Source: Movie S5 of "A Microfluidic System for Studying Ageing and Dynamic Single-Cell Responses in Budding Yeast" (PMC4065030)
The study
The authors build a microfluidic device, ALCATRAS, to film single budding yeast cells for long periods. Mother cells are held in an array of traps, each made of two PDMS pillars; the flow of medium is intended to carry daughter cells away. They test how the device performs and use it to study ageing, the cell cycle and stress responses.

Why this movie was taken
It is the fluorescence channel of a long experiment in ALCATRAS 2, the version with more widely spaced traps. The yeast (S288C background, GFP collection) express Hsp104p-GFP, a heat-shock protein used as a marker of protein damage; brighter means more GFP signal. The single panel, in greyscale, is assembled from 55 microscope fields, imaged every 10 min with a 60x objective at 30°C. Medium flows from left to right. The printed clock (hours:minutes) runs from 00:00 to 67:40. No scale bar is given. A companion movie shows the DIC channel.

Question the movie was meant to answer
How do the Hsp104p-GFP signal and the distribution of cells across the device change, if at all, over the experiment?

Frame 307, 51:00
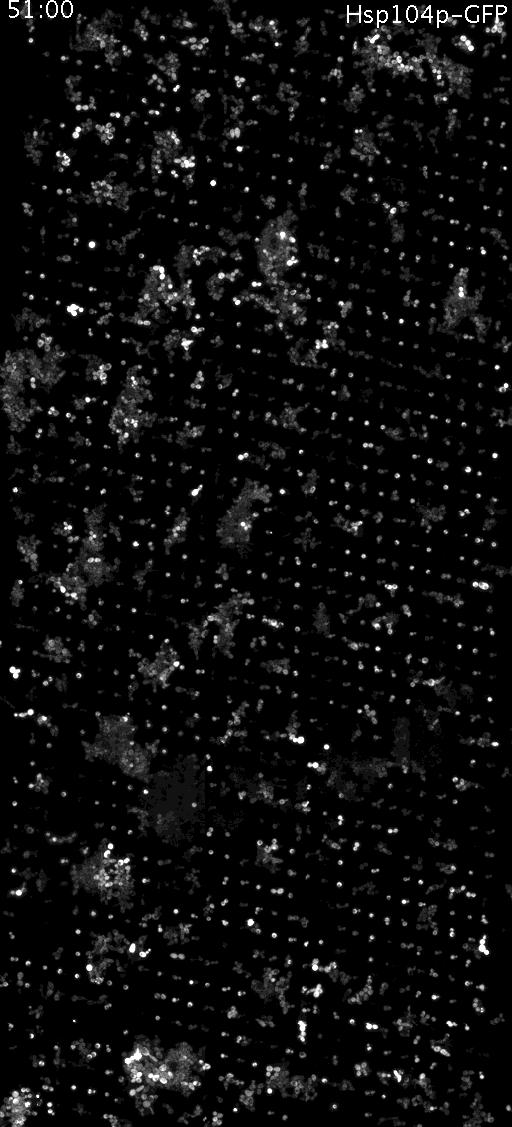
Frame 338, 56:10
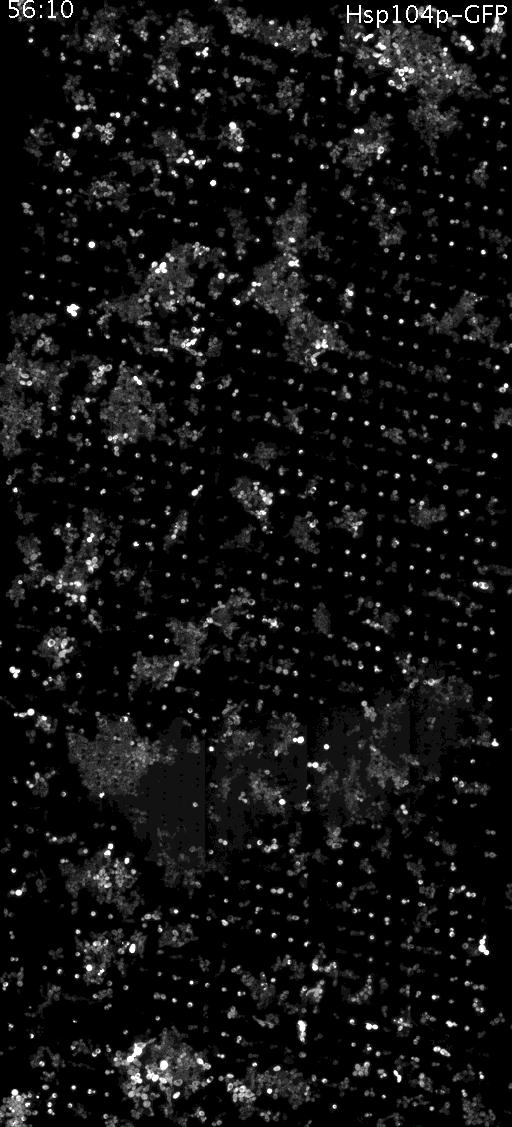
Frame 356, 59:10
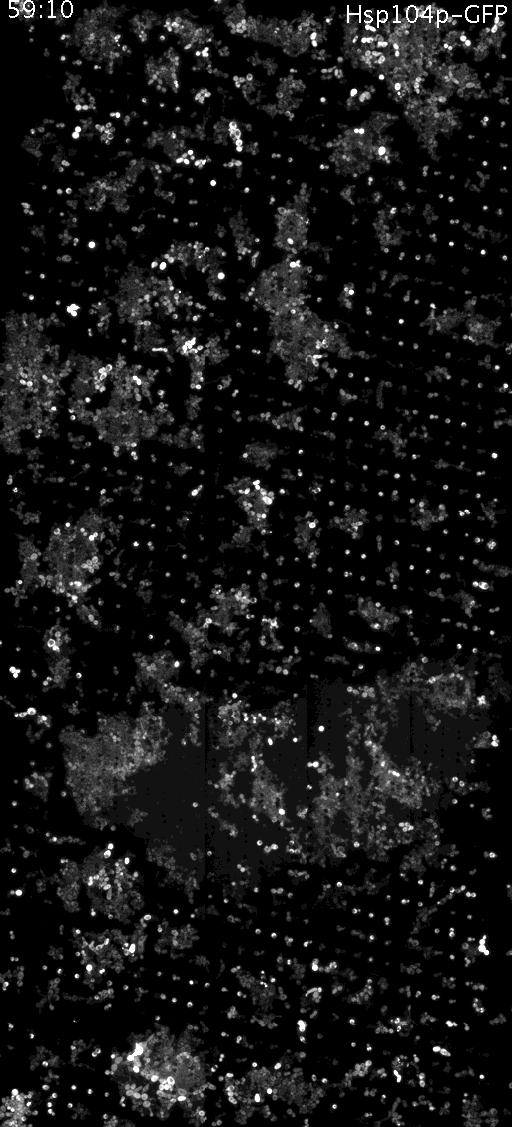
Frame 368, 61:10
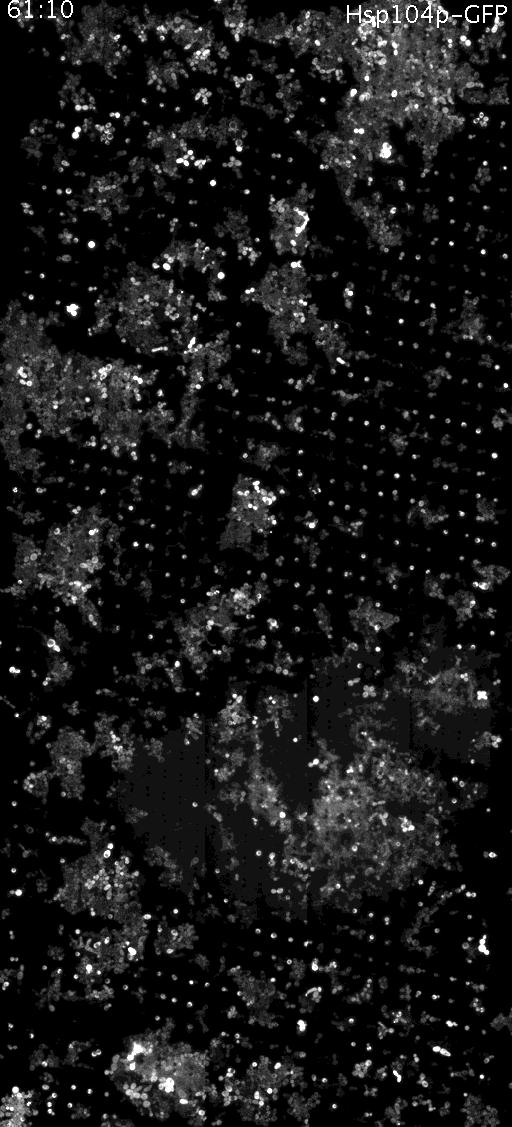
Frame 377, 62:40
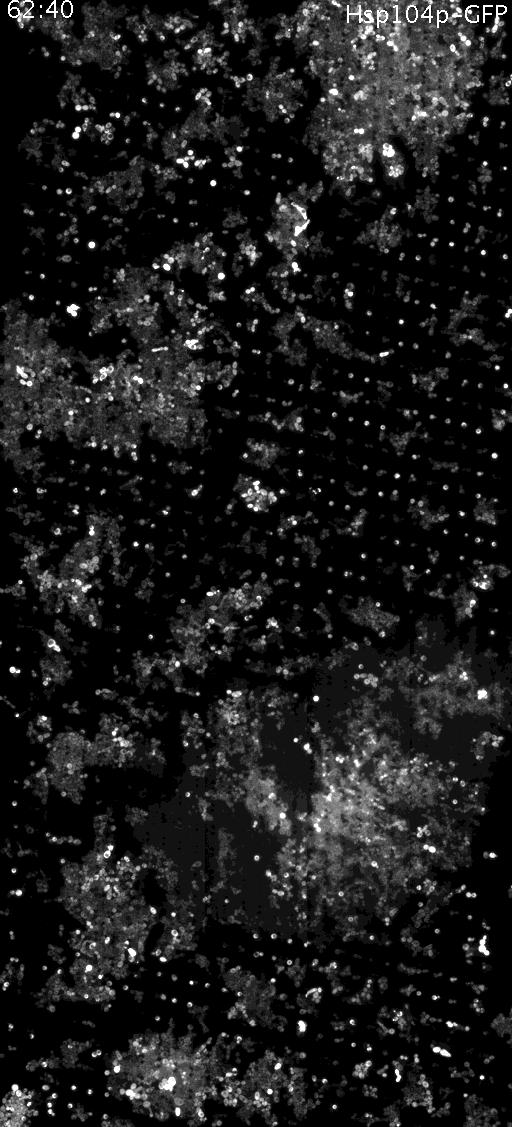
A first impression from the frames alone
A second, almost Hsp104p-GFP-negative cell population takes over part of the device. Frames: a faint patch becomes a broad layer whose area, per the notes, doubled about every 2.5–3 h before 56:10. The notes report that the companion DIC movie shows packed cells smaller than the fluorescent yeast. The background describes only Hsp104p-GFP yeast. Inference: a lineage that lost or barely expresses the fusion, or a contaminant. Either would be an unplanned competitor that helps block flow.

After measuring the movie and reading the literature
Smaller, dim cells colonise part of a yeast chip
In a film of yeast that should all carry a fluorescent protein-damage marker, smaller and much dimmer cells appear in scattered traps within the first hours and later form a layer in the clog that fills much of the lower half of the device.

This run was meant to follow one yeast strain carrying Hsp104p-GFP. The first reader proposed that a faint layer in the lower half was a second, almost GFP-negative population. The layer is real and made of cells; what those cells are has not been tested, because nothing was plated or sequenced.

In the companion DIC movie the faint areas are sharply imaged, packed cells. Their GFP forms its own peak at grey 16-19, present in the lower half and absent from the upper. They sit closer together: in every dim block measured, 4 of 4 at frames 296-305 rising to 33 of 33 at frames 350-357, DIC spacing was finer than in 90% of bright blocks, about 2.4 against 3.0 px, and finer than adjacent bright blocks in 31 of 31. An open dim colony, measured before the layer formed, agrees. Spacing is near the pixel limit and the blocks belong to one layer, so this supports smaller cells without giving an exact size.

The dim cells are older than the layer. Active traps without clear GFP number 4 of 1,491 in the first two hours (some doubtful), 26 of 1,486 by 3-5 h in 19 separated groups, and 90 of 1,490 at 8-10 h, then 7 of 1,493 by 25 h. In the one focus traced, a bright mother left its trap between frames 93 and 94, dim cells from beside it later occupied that trap, and a patch grew there. From frame 258 to 354 the lower-half dim area rose from 1,738 to 37,224 px, doubling about every 3 h. Area mixes division with capture and washout, so faster division is not shown.

One argument failed. I had read the dim cells as unable to raise Hsp104 in the clog. With more sites, 17 of 25 dim blocks more than doubled in brightness, against 77 of 83 bright blocks, and a pillar test for glare was undecided because its bright control failed. Dim blocks stayed below bright neighbours in 23 of 24, but low expression and no expression cannot be told apart.

A contaminating yeast or unlabelled strain is the best explanation (about 65%); a tag-loss or low-expressing lineage is next (22%). The paper reports clogging and single-colony cultures but no such cells; Fig. 2F shows only early, retained cells. Contamination and clogging are named hazards (PMC11657196). This is a real, unreported case of a known kind, useful mainly as a caution about this run's clogging and untagged late arrivals.

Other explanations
(1) GFP-loss or low-expressing lineage of the same yeast, perhaps already mixed in the starting culture: about 22%. For: yeast-like clusters; 17 of 25 dim blocks more than doubled in GFP, which a low expresser would do. Against: smaller spacing (33 of 33 blocks) and scattered early sites.
(2) Clonal low-stress, fast-growing state with low Hsp104: about 7%. For: stress-protein level varies with growth in clonal yeast (PMC3348152). Against: reported there as continuous, here two-peaked; size difference; largely confined to the lower half. Late brightening no longer counts against it.
(3) Ordinary cells defocused, shaded or compressed: about 2%. Against: sharp DIC, finer spacing in open colonies and before full clogging.
(4) Bacteria: about 3%. Spacing is roughly 80% of the yeast's, but shape is unresolved.
(5) Codec or stitching artefact: under 1%. It explains the flat grey value and seams, not the DIC cells.

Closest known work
PMC11657196 (opened at passages), nearest: a yeast lifespan chip paper naming contamination, cell loss and aggregate-dependent flow obstruction as problems. Same: contamination and clogging in ageing chips. Differs: the passages read do not follow a dim second population from traps to clog.
PMC3348152 (opened at passages): clonal yeast vary in growth and Tsl1-GFP. Same: stress-protein differences between microcolonies. Differs: continuous, not a small, dim class.
PMC4065030 (source, opened): clogging only.
Left as new: the documented case in this published run. Seven searches gave no report of it; their other hits were seen only as abstracts.

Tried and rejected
Against or uninformative:
- Claim that dim cells fail to brighten in the clog: withdrawn. First based on two dim sites and one bright. With 25 dim and 83 bright fixed blocks, 17 of 25 dim blocks more than doubled, 14 of 25 reached at least 45, and dim/bright ratio went from 0.34 to 0.41. Blocks are fixed in space, so invasion by bright cells is possible.
- Glare test with PDMS pillars, 200 sites: pillar signal rose 10.7 to 69.5 and the ring 18.2 to 92.2, so much of the rise is shared; but in the bright control (115 sites) the ring-minus-pillar difference did not rise either (29.1 to 22.9, with saturation). The control failed, so the test cannot decide. Only 15 of 200 sites stayed uniform; 6 of those 15 gained contrast.
- Automatic 16 px size test at frames 240-290 found dim equal or coarser (e.g. 3.39 against 3.11 px): its dim class allowed black pillar zones. Requiring real dim signal reversed this.
- Bright-cell spacing also falls with clogging (3.15 to 2.81 px), so compression contributes late.
- DIC colony tracking failed through merging with pillars; its doubling times are unused.
- GFP-positive area doubled in 7.2-7.6 h, but with a large trap baseline, so not a growth comparison.
- Measured dim area falls to 6,891 px by 407, partly because glow crosses the cutoff.
- A loose dim mask gave 0.16-0.17 of packed pixels even in the upper half, so it overcounts edges and pillars.

